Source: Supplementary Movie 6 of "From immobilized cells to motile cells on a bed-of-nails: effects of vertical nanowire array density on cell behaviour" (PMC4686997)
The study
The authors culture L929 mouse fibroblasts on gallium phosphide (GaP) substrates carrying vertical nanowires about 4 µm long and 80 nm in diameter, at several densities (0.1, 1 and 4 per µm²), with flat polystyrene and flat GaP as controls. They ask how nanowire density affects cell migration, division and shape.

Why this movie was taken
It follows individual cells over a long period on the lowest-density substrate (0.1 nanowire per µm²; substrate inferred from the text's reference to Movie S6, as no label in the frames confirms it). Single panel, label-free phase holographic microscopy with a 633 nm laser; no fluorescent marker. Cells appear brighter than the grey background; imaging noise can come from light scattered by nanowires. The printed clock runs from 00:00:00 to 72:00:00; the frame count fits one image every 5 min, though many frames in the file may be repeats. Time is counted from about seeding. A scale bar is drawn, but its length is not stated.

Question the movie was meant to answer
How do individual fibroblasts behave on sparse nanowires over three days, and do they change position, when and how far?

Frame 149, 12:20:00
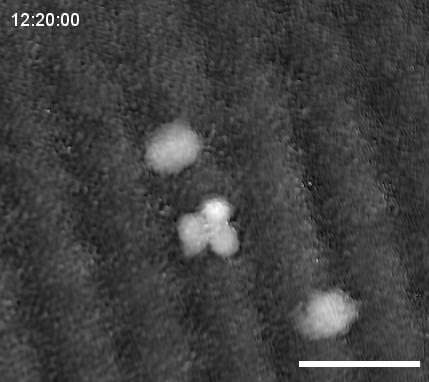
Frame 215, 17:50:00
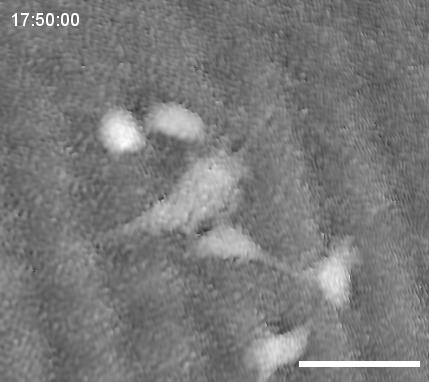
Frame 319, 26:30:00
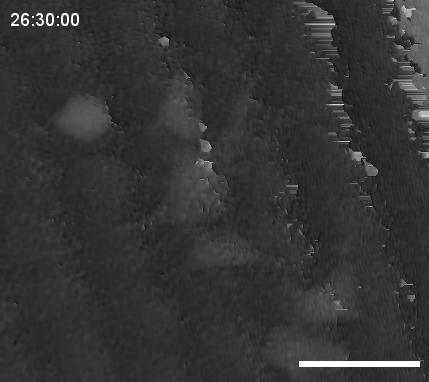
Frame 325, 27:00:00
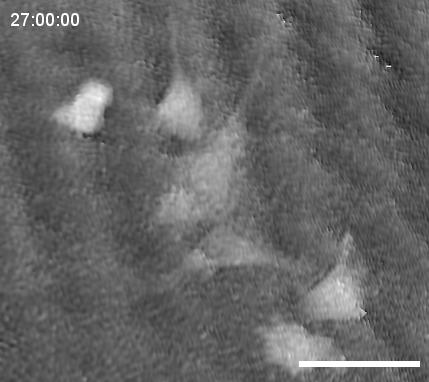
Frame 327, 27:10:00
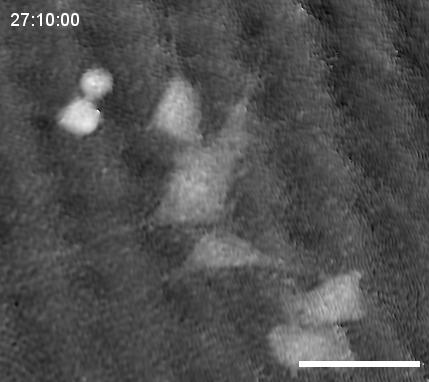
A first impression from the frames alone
After about 47:30 every visible division belongs to one founder's lineage, while the other two lineages stop dividing. Seen: the upper founder's descendants divide at about 14:40, 27:10, 32:40, 42:40, 45:50, 54:50, 58:40, 59:10 and twice near 66:50. The lower founder's lineage divides at about 13:50, 33:30 and 47:30. The large founder's lineage divides only at 12:10-12:50. The oval lower cell and the right-edge cell, taken as the pair born near 33:30, stay in view for about 38 h without visible rounding, although their mother cycled in about 20 h. Established: clones in one culture can differ in cycle length, and damage or stress can arrest a lineage. Inference: arrest state may be inherited, or the lower/right region may differ locally in wires, crowding or damage. Three founders cannot separate lineage from position, and the right-edge cell is only partly in view.

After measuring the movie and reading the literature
One cell family keeps dividing; two fall quiet
In the last day of one movie of mouse fibroblasts on sparse nanowires, five of six cells from one founder divided and none of the six from two other founders did, but two of those six came from a three-lobed division, two were newly born and two were partly out of view, so a shared "family off-switch" is not shown.

What cannot be tested comes first. There is no nuclear, damage or cycle marker, wires cannot be seen, and the control movies opened stop at 20 h, so neither inherited arrest nor any effect of wires can be decided here.

What is seen: three fibroblasts seed this field and leave unequal families, 11, 4 and 2 cells by adding up divisions. After 47:30, five of six cells of the upper family divide and none of the six others do. The first reader's tally is right. "Stop dividing" says more than it supports, because the six quiet cells are three different pairs.

The first pair was born abnormally. The large founder rounds at 12:00, shows three lobes at 12:10-12:20, and two merge, leaving a large and a small cell (the same cell in Movie S3). Their integrated phase signals differ threefold, against 1.2 to 1.4 for two ordinary sister pairs. That is more than the twofold difference equal lobes predict. Neither divides in the next 59 h. That failed cytokinesis caused the silence is inference from one event.

The second pair was born at about 47:00 and had 25 h; their mother took 33.5 h. Nothing needs explaining.

The third pair, born at 33:30, stays undivided for 38.5 h, but one is half beyond the right edge from about 41 h and the other slides under the bottom edge late on.

The numbers are weak: p=0.015 for all, 0.048 without the first pair, 0.11 without the newborns, and 0.065 or 0.14 by time at risk, all flattered by related cells and hindsight.

Some evidence goes against my reading. The upper division at 32:40 also looked multi-lobed, yet both daughters later divided. In Movie S7, apparently the same field, about two of seven starting cells leave few or no descendants without a three-lobed division. Heat-stressed polyploid cancer cells often divide again, and sister cells can share a long G1. So I hold the three-causes view at 55% and lineage-wide slowing at 20%.

The paper follows only the upper family, reports mean growth equal to controls, and discusses failed cytokinesis generally. The group's earlier paper (PMC4282547) shows three-way attempts leaving a large cell that later divided. What remains new is one partial failure with a long silence. Verdict: real tally, ordinary or unproven causes, low interest.

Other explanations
Lineage-wide inherited slow cycling or arrest (damage, p21, stress): about 20%. For: both sisters are quiet in each pair; 0 of 6 against 5 of 6; sister G1 lengths correlate in PMC5364389; slow founders without three-lobed division in S7. Against: the lower lineage divided at 33:30 and again at 47:00; two of its four cells are just young; three founders; no marker.
Chance plus short follow-up: about 12%. For: exposure-weighted 0.065, or 0.14 without the three-lobed pair, before correcting for hindsight. Against: two fully visible cells undivided for 59 h.
Local position (wires, damage, crowding): about 8%. For: quiet cells lie centre to lower right. Against: a lower-right cell divided at 47:00. Wires are not visible and place cannot be separated from lineage.
Missed or off-field division or swap as the main cause: about 5%; it could apply only to the 33:30 pair and the lower newborn at the edge. No doublet seen, tracks continuous, but off-frame parts cannot be checked.

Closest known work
NEAREST, opened: PMC4282547, same group: L929 on GaP nanowires. Fig 4b shows a cell that tries to split in three, aborts, spreads as one large cell and later splits in four; similar anomalies occur less on medium wires; large multinuclear cells follow aborted division. Same: cells, imaging, three-way attempt, large product. Left as new: one case on the sparse substrate where the failure is partial (one large plus one small cell) and neither divides for 59 h. No lineage comparison there.
Opened: PMC6721694, heat-stressed cancer cells; polyploid cells from cytokinesis failure or fusion mostly divide again, which counts against assuming arrest. PMC5364389, RPE1 sisters share p21 level and G1 length; supports the lineage rival.
Not opened, title or abstract only: PMC5575028 (tripolar mitosis and arrest in embryos), PMC3382600 (confinement and multi-daughter division), PMC6039982 (pedigree correlations).

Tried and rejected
An automatic rounding index failed its positive control: it discarded 186 of 263 frames, and quiet cells reached 2.6-2.7, like the dividing oval cell (2.59); no negative is drawn from it. My first signal ratio used three chosen frames (2.7-3.1); other frames of a check gave about 2.1 to 4.0, so I re-measured 100 frames with ordinary sisters as control. A simple 2:1 share is not confirmed by the median of 3.0. Growth of the large cell over time is not claimed, because display contrast varies. A possible three-way division on polystyrene (Movie S1) could not be judged under the drawn track, so three-lobed division cannot be called absent from controls. The idea that irregular division always leads to quiet was rejected by the 32:40 division.

